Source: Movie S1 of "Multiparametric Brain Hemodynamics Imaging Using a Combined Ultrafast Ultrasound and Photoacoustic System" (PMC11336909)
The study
The authors build a head-mountable probe that interleaves ultrafast ultrasound and multispectral photoacoustic imaging, and use it to map blood volume, blood flow and oxygen saturation in the brains of isoflurane-anaesthetised adult Sprague Dawley rats through a cranial window.

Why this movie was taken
It is the blood-volume part of a hypercapnia test (2 min baseline, 3 min of 5% CO2 in the inhaled gas, 3 min afterwards). The view is a coronal section at about Bregma -5.8, with the cortical surface at the top. Left: power Doppler image in grey (display range -55 to -10), a proxy for cerebral blood volume (CBV) from moving red blood cells, without contrast agent. Right: relative CBV change per pixel against the mean of the first ten time points, colour scale -50% (dark blue) to 200% (dark red). Frame number and CO2 state are printed above both panels; axes are in pixels. 147 frames, about 3.3 s apart, about 8 min in all. No scale bar.

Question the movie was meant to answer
Does blood volume change when CO2 is inhaled and after it is withdrawn, and does any change differ between brain regions and individual vessels?

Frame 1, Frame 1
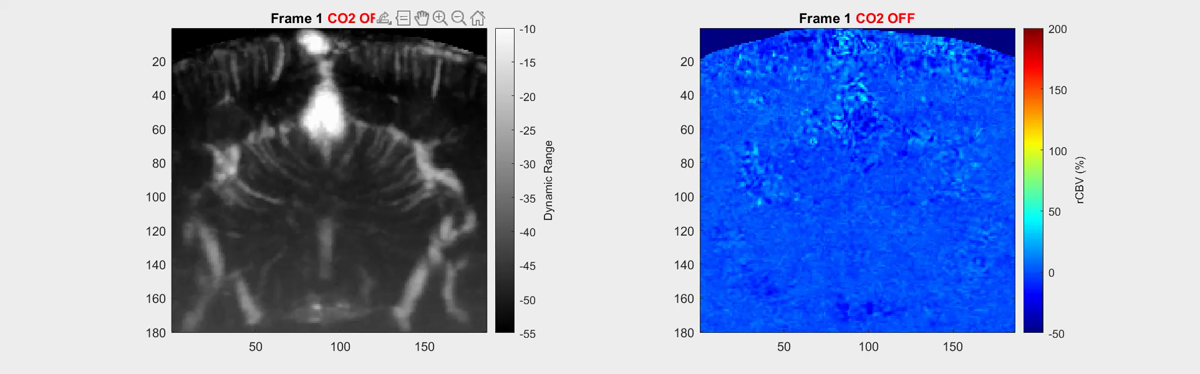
The rat brain is at rest under isoflurane, breathing gas without added CO2, and its blood vessels are filled at their baseline level. Moving red cells outline the vascular tree. Pial vessels on the cortical surface connect with penetrating arterioles and ascending venules, seen as short columns crossing the cortex. The superior sagittal sinus lies at the dorsal midline, and the very strong signal beneath it is probably a large collecting vein above the midbrain. Below, curved vessels converge through what is probably the superior colliculus toward the periaqueductal region. Power Doppler alone does not separate arteries from veins. Capillaries contribute only a diffuse background, and in the deep tegmentum this background brightens smoothly with depth, so there it is probably mostly amplified noise, a known problem of ultrafast Doppler [PMC6358982].

Normally, arteriolar smooth muscle sets cerebrovascular resistance. Inhaled CO2 crosses the blood-brain barrier and acidifies the fluid around these cells; in other work, potassium channels and nitric oxide help them relax, raising flow and blood volume. The test asks how much of this reserve each region and vessel has, given that isoflurane already dilates vessels.

For now, rCBV sits near zero throughout the tissue. Scattered small gains and losses around the midline vessels, superficial cortex and lateral midbrain vessels show no coherent regional change, so they are probably pulsatility or measurement noise rather than vasodilation.

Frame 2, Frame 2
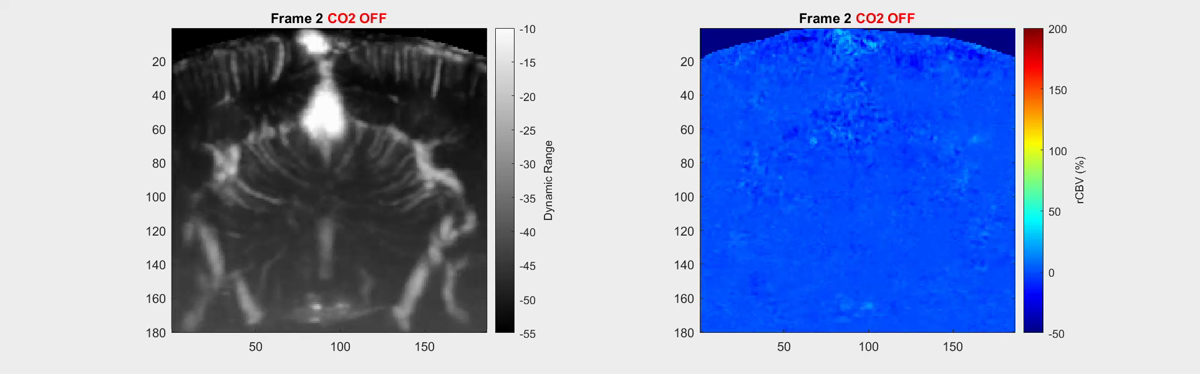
Vascular tone holds steady over these 3 s: the cortical columns, collicular vessels and deep midbrain vessels keep the same course and nearly the same power Doppler signal, with no added CO2 to relax the arterioles. The scattered rCBV deviations fall to about half everywhere at once, around the lateral midbrain vessels and in vessel-poor tegmentum alike. Measurement noise, averaged less in the first frame, explains such a field-wide fade better than vessels settling, since a real change in vessel calibre would be expected to persist and spread along a vascular territory. Residual speckle stays around the midline sinus and the superficial cortex.

The small vessels at the ventral midline swing from slightly below baseline to slightly above it. They are probably branches near the basilar artery, where cardiac or respiratory pulsation could cause such a flip, but it is no larger than frame-to-frame fluctuation. Because this frame belongs to the ten that define the reference, values near zero are partly built in; they show short-term stability, not how much dilatory reserve remains.

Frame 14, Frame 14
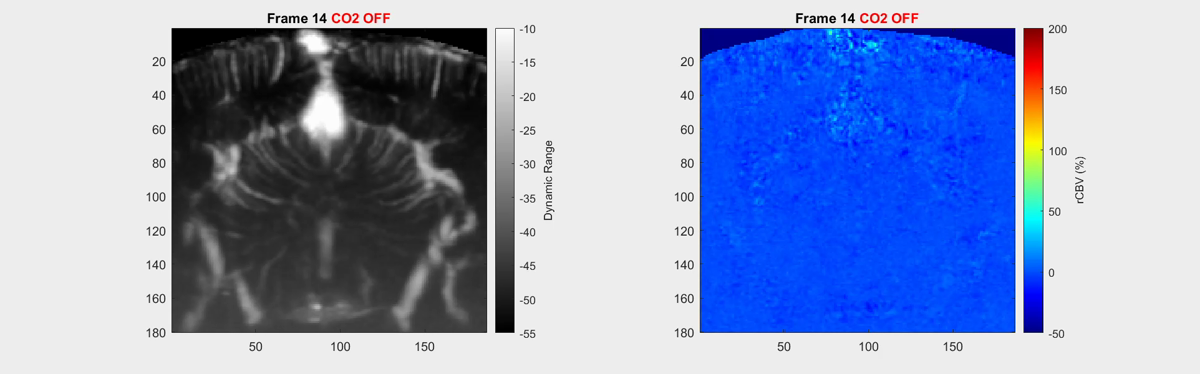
Cerebral vascular tone stays steady for another 40 s without added CO2: the cortical columns, collicular arcs and large ventrolateral vessels keep their course and power Doppler signal. This frame lies outside the ten-frame reference, so near-zero rCBV is now an independent sign that resting blood volume is holding.

The midline sinus, the large vein beneath it and the superficial cortex carry a mixture of small gains and losses, stronger than in the middle of the reference window. That growth does not establish drift: frames inside the window are compared with an average that contains them, and neighbouring frames behave as if averaged over about 15 s. Dilating arterioles should instead raise rCBV coherently along their territory. Fluctuating echoes from the strongest vessels fit better, and the tissue has not measurably moved.

The ventral midline branches sat up to about 5% above baseline, sank about as far below it and remain about 3% below. Averaging would hide beat-to-beat pulsation, so weak vasomotion or plain fluctuation could each produce this slow swing.

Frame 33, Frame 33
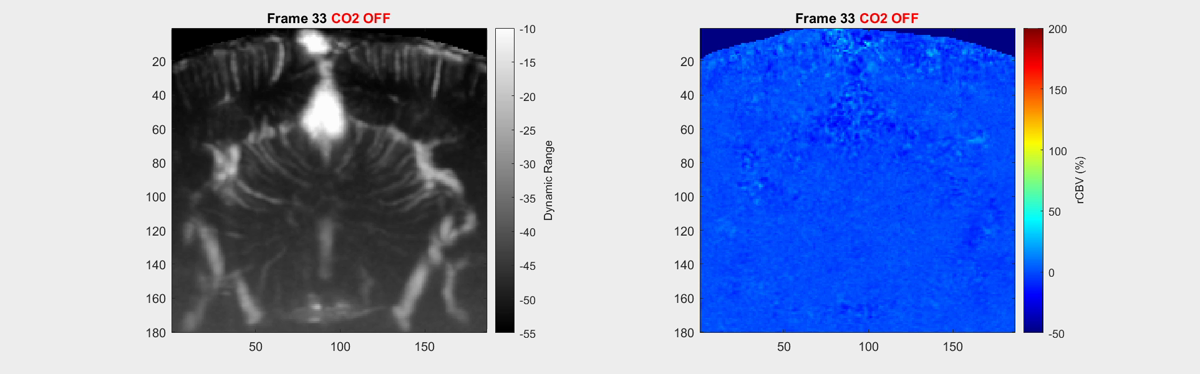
The cerebral circulation holds its resting volume for another minute or so. Cortical columns, collicular arcs and ventrolateral trunks keep their course and power Doppler signal, and most of the parenchyma stays near zero rCBV, so arteriolar tone has not measurably shifted before CO2 arrives.

The midline veins are less steady. The superior sagittal sinus keeps a mostly positive deviation through much of the interval, up to about 10%, then fades to a mixture. The large vein beneath it loses its positive bias and ends with more losses than gains. Superficial cortex gains faint positive patches that largely subside. Because these swings reverse, slow fluctuation fits better than one-way drift. Small changes in venous pressure or filling could contribute, but the granular mix of signs could equally come from fluctuating echoes in fast-flowing blood.

These local swings set the noise floor: a CO2 response should be larger, sustained and coherent along vascular territories.

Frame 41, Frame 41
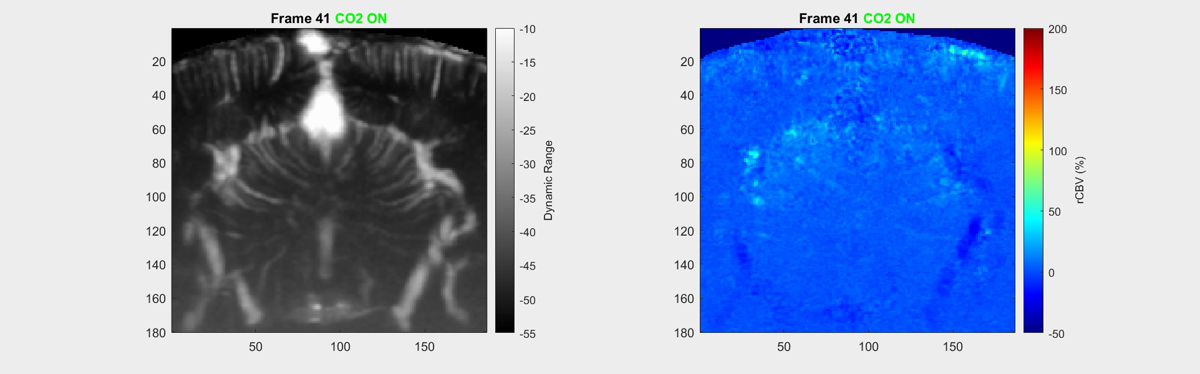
The cerebral circulation begins to respond about 10 s after CO2 is switched on, although averaging between frames blurs this onset by several seconds. rCBV rises over the dorsal collicular surface and in the collicular arcs and lateral midbrain vessels, reaching roughly 30-60% at the strongest spots and more clearly on one side. Because the rise follows connected vessels and grows over successive frames, early arteriolar relaxation fits better than the baseline flicker. The delay probably covers gas delivery, lung-to-brain transit and CO2 diffusion to smooth muscle. Vessel layout in the Doppler image is unchanged, as expected when such increases span only a few decibels of its 45 dB range.

Cortex stirs almost together with the colliculus: upper cortex is up only about 5-10%, most laterally, while a superficial lateral vessel on the other side gains about a third. Faint patches were there before CO2, but this rise is now beyond their swings. Deeper cortex and tegmentum remain near zero.

The ventrolateral trunks go the other way, by about 5-10%, especially one that had a faint earlier dip. Blood redistribution, lower upstream pressure or reduced red-cell aggregation in faster flow could contribute; constriction is not established.

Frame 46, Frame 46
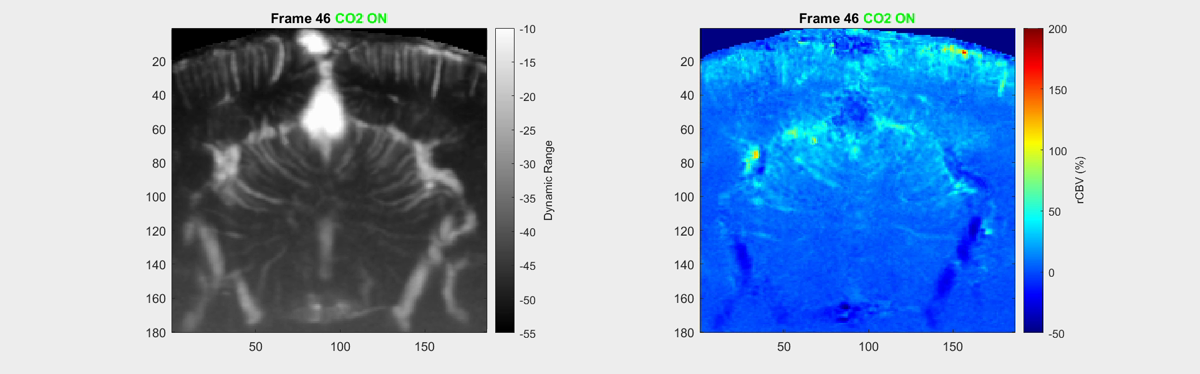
The CO2 response becomes regional: over about 16 s, resistance vessels supplying the collicular midbrain and cortex probably relax together and their beds fill. rCBV rises along the collicular arcs on both sides, so the earlier one-sidedness mostly reflected a difference in onset or strength. Through the cortex of both hemispheres the early faint gain becomes plain from about frame 43, so the cortical response is real. Upper cortex now stands roughly 20-30% above baseline, the dorsal collicular surface about 35% and the deeper colliculus about 15-20%, while a superficial lateral cortical vessel and a lateral midbrain vessel reach about 100% or more. The latter has a decrease right beside it, so a slight vessel shift may exaggerate its gain. The tegmentum has barely risen, although its weak signal would hide a small change.

The ventrolateral trunks now fall about 15-20% on both sides, and the ventral midline vessels join them. This shared behaviour of large basal vessels argues against local noise. Redistribution toward dilated beds or weaker red-cell scattering in faster flow could explain it; rCBV alone cannot show constriction. The sagittal sinus and large midline vein stay grainy but near baseline, so the basal trunks change before the dorsal veins.

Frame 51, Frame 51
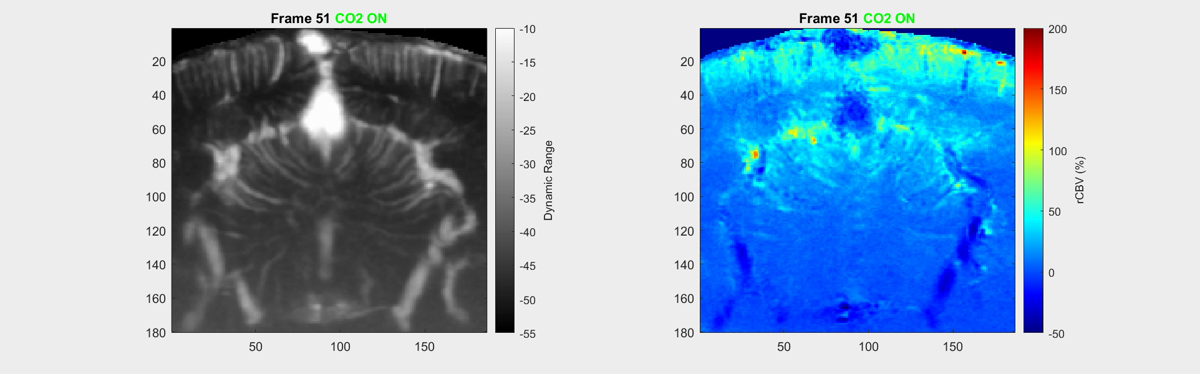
Cortical vessels keep filling at a similar or slightly faster pace, about 5% per frame, so the cortex catches up with the colliculus. Upper cortex reaches roughly 40-60% above baseline and deep cortex about 30%; one side leads, with superficial spots around or beyond 100%. Superficial and deep layers rise in step relative to their size, with no spread from surface to depth, which suggests that penetrating arterioles and the beds they feed dilate together as tissue CO2 climbs. The dorsal collicular surface keeps gaining, to about 55%, while the deeper colliculus slows near 20%. The tegmentum stays near baseline, but noise rising with depth would dilute any gain there, so weak reactivity is not established.

The sagittal sinus and large midline vein now begin to fall more coherently, several frames after the basal trunks, which stay low. Veins draining dilated beds should receive more blood, so redistribution alone explains this poorly. In the companion flow recording of this test, upward flow in the midline vein has quickened from about 17 to 19 mm/s. Faster flow breaking up red-cell aggregates, which lowers blood echo in other work [PMC10955029], is therefore a candidate for this vein; the earlier basal drop may have another cause.

The lateral midbrain hotspot still has a decrease beside it, so its peak remains suspect.

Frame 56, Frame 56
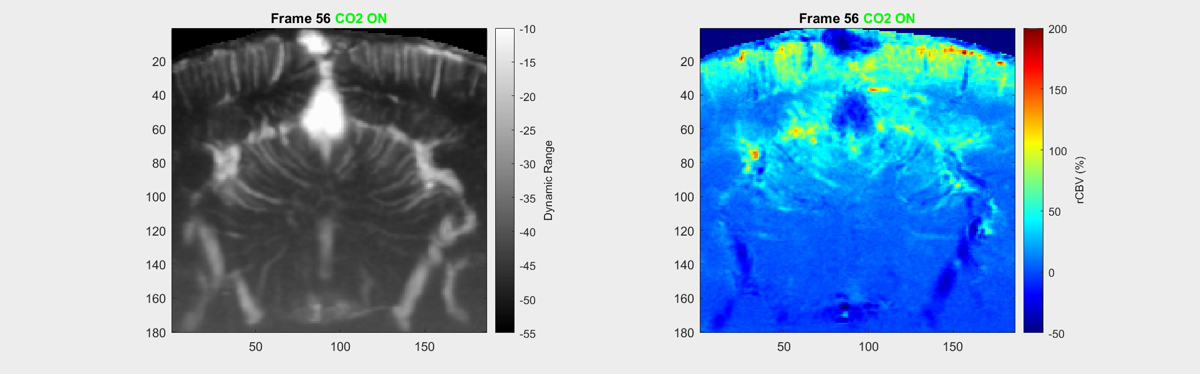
The cortical response is still building about a minute into CO2, with no plateau yet, probably because rising tissue CO2 keeps relaxing arteriolar smooth muscle. Upper cortex climbs over successive frames to roughly 60-110% rCBV. The leading hemisphere stays ahead overall, but the medial cortex of the other has drawn level with it. Deeper cortex rises less, and the collicular arcs gain more modestly on both sides, so cortex now exceeds most of the colliculus. The tegmentum remains only slightly above baseline; this could be a weaker response, but the gain shrinks smoothly with depth as noise grows, so part of the difference may be lost sensitivity.

Individual vessels also diverge. A small vessel beside the midline below the cortex passes 100%, while a prominent column crossing the leading cortex stays near or below baseline amid filling tissue. Net flow along it runs upward in the companion flow recording, and upward flow marks ascending venules in other rat work [PMC9039668], so it is probably a venule that carries faster flow without gaining much volume.

The sinus, large midline vein and basal trunks remain low, and the ventral midline vessels fall further. Faster flow weakening red-cell echoes fits the midline vein, but the basal vessels show no matching rise in vertical speed.

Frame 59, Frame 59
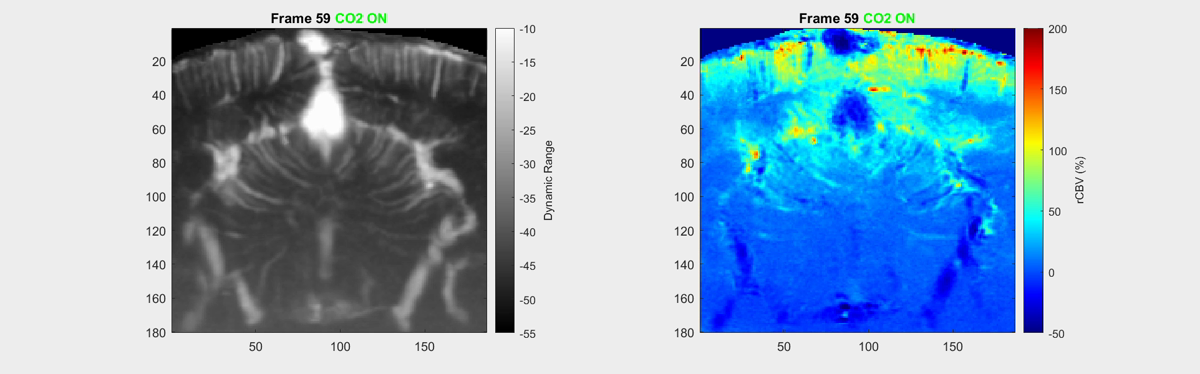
The cortical bed keeps filling over these 10 s while the collicular response levels off, so the two regions now diverge in timing as well as size. Upper cortex climbs steadily to roughly 70-120% rCBV in both hemispheres, with superficial spots near or above 150% on the leading side and new ones near the midline on the other. Cortical arterioles therefore probably still had dilatory reserve. The collicular arcs and dorsal collicular patches barely change, perhaps because their vessels are nearing their limit at this CO2 level, though a brief pause is possible. The tegmentum also stays close to baseline.

The low column in the leading cortex is not unique: prominent columns in the other hemisphere also stay near baseline while the tissue around them fills. They too contain upward flow in the companion recording, so ascending venules seem to gain little, and the volume probably collects in the arteriolar side and the small vessels between. Faster flow weakening echoes in these venules is another possible contributor, as it may be in the still-low midline vein.

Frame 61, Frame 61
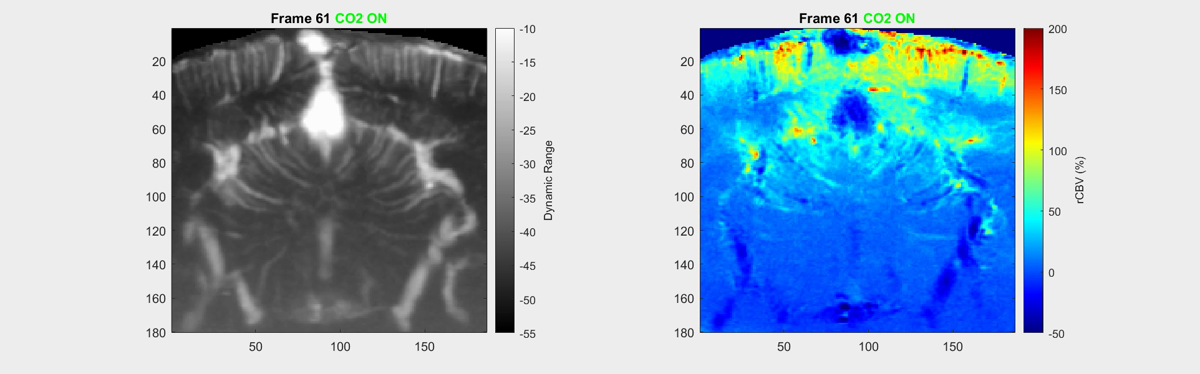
Cortical resistance vessels are still relaxing, so the cortical bed keeps gaining blood over these 7 s. The gain builds across successive frames in both hemispheres. Much of the leading upper cortex reaches roughly 90-130% rCBV, and the medial cortex of the other hemisphere rises at the same pace and to a similar level, while its lateral cortex lags near 50%. The surface beside the midline on the leading side also climbs, locally past 150%. Dilating pial vessels could explain this, but the spot borders the low sagittal sinus, so a slight vessel shift may exaggerate it.

The collicular arcs again hardly change, which makes the pause seen earlier look more like a plateau, though the time is still short. Because the cortex keeps climbing under the same inhaled CO2, the difference probably lies in local vascular reserve rather than gas delivery. The tegmentum remains only slightly above baseline, and the prominent cortical columns, large midline veins and basal trunks keep their low values.

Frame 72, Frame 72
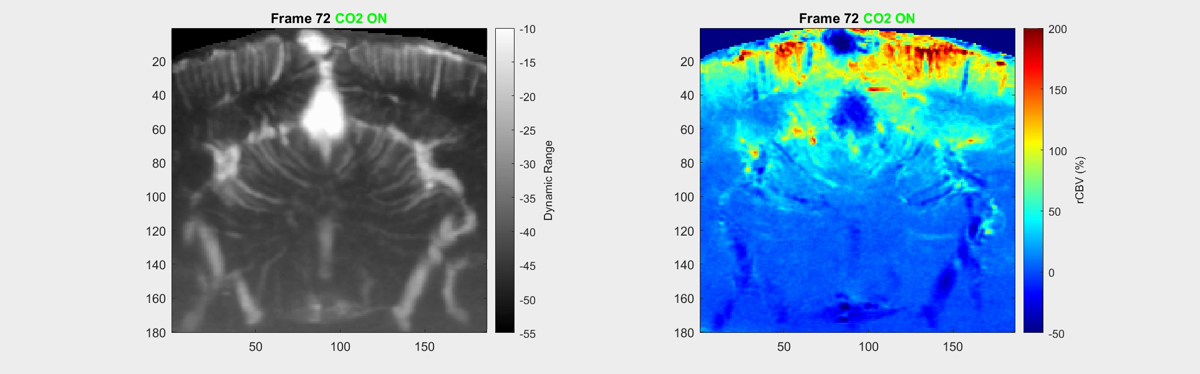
Upper cortex keeps accumulating blood nearly two minutes into CO2, probably because its arterioles still have reserve to relax. Over about 36 s the gain builds unevenly. It concentrates in the superficial layers, reaching roughly 130-200% in parts of the leading hemisphere and locally beyond 150% in the medial cortex of the other, while deep cortex gains much less. The highest values form short radial columns below the surface. Cortex with downward flow in the companion recording gains most, so these columns are probably penetrating arterioles and the beds along them, whereas the columns that stay near or below baseline carry upward, venous flow.

The broad collicular response holds, near 70% at the dorsal surface and 20-25% deeper, which strengthens the case for a plateau. Within it, individual arcs on both sides sink to or below baseline, so vessels within one region diverge. At least one of these also carries upward flow and may be a draining vein. Faster flow weakening red-cell echoes or reduced filling could explain the loss; rCBV cannot distinguish them. The tegmentum remains close to baseline, and the sinus, large midline vein and basal trunks remain low.

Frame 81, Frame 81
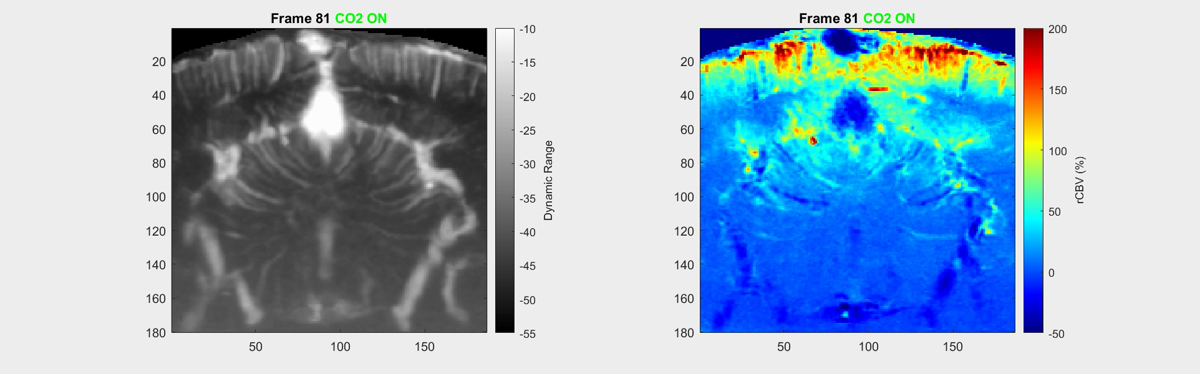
Cortical arterioles appear to be approaching the limit of their dilation, as the cortical bed gains blood much more slowly over these 30 s than before. In the leading hemisphere, the strongest superficial columns stay near 150-200% rCBV, and the tissue around them fills in only slightly. The medial cortex of the other hemisphere still climbs a little, with more spots near 200%. Values near the top of the scale may be clipped, so this slowing is judged mainly from the tissue between the peaks.

Single vessels stand out more. The small vessel beside the midline below the cortex now reaches the top of the scale, and a spot in the dorsal colliculus does nearly the same, although the broad collicular response holds. A thin transverse tegmental vessel is modestly raised while the tissue around it stays near baseline, so the weak tegmental average hides some local recruitment.

The low cortical columns and collicular arcs, the sinus, midline vein and basal trunks persist, arguing against brief fluctuation.

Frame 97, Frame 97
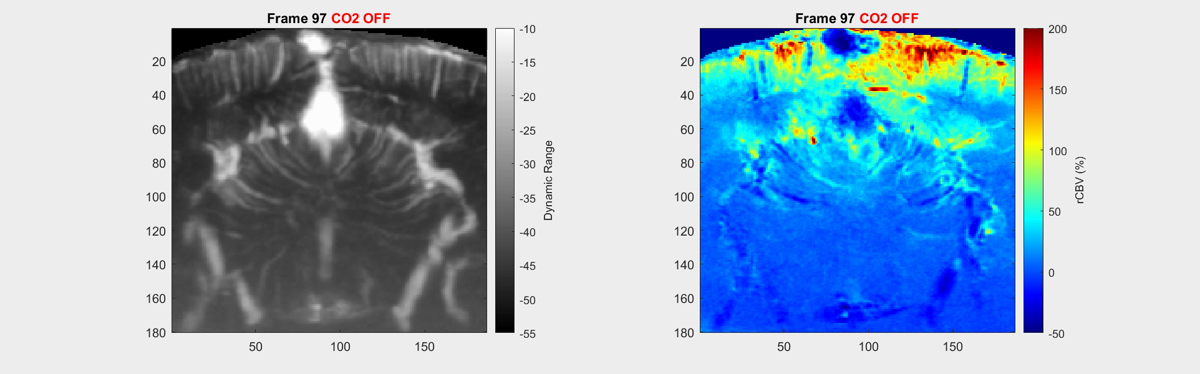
Cortical arterioles begin to regain tone soon after CO2 is withdrawn, as falling tissue CO2 probably lets their smooth muscle contract again. Until then the cortical bed kept filling, with superficial values near 200% spreading in the leading hemisphere and strengthening medially in the other, so my suggestion that dilation was nearing its limit was premature. The gain is still near its peak just after the switch, then falls clearly by about 15-20 s. This lag fits gas washout and blood transit, as at onset. Upper cortex loses volume in both hemispheres, although the leading one remains far above baseline.

The colliculus turns at nearly the same time: its dorsal surface loses about as large a share of its gain as the cortex, and the deeper bed begins to slip. Because its gain was smaller, the loss is harder to see. The tegmentum stays near baseline.

The basal trunks and ventral midline vessels reverse first, climbing back toward baseline within about 10 s of the switch, and the large midline vein becomes a little less negative. They also led at onset, so something upstream, such as pressure or flow in the basal vessels, probably responds before the cortical bed empties. The sagittal sinus remains low.

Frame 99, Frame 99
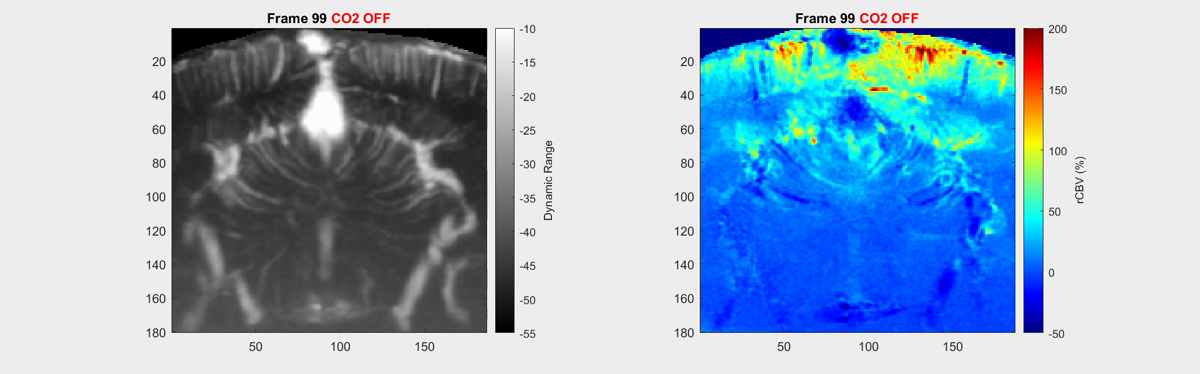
Cortical arterioles keep regaining tone as CO2 washes out, so the cortical bed empties further over these 7 s. The loss continues in each successive frame and spans both hemispheres. In the leading one, upper cortex drops from mostly 100-150% toward 80-120% rCBV, and the superficial columns near 200% shrink to a small cluster. Medial cortex on the other side also fades, which makes a sustained recovery more likely than a brief fluctuation.

The colliculus empties in step: its dorsal surface falls from about 60 to 50% and its deeper bed from about 22 to 19%, a similar share of their gain as in the cortex. The small vessel beside the midline below the cortex begins to come off the top of the scale, the dorsal collicular hotspot falls, and the thin transverse tegmental vessel fades toward baseline.

The ventrolateral trunk of one side and the upper part of the other have returned to baseline while the cortex is still mostly filled, so their signal loss does not simply mirror cortical volume. The sinus, large midline vein and low cortical columns remain depressed.

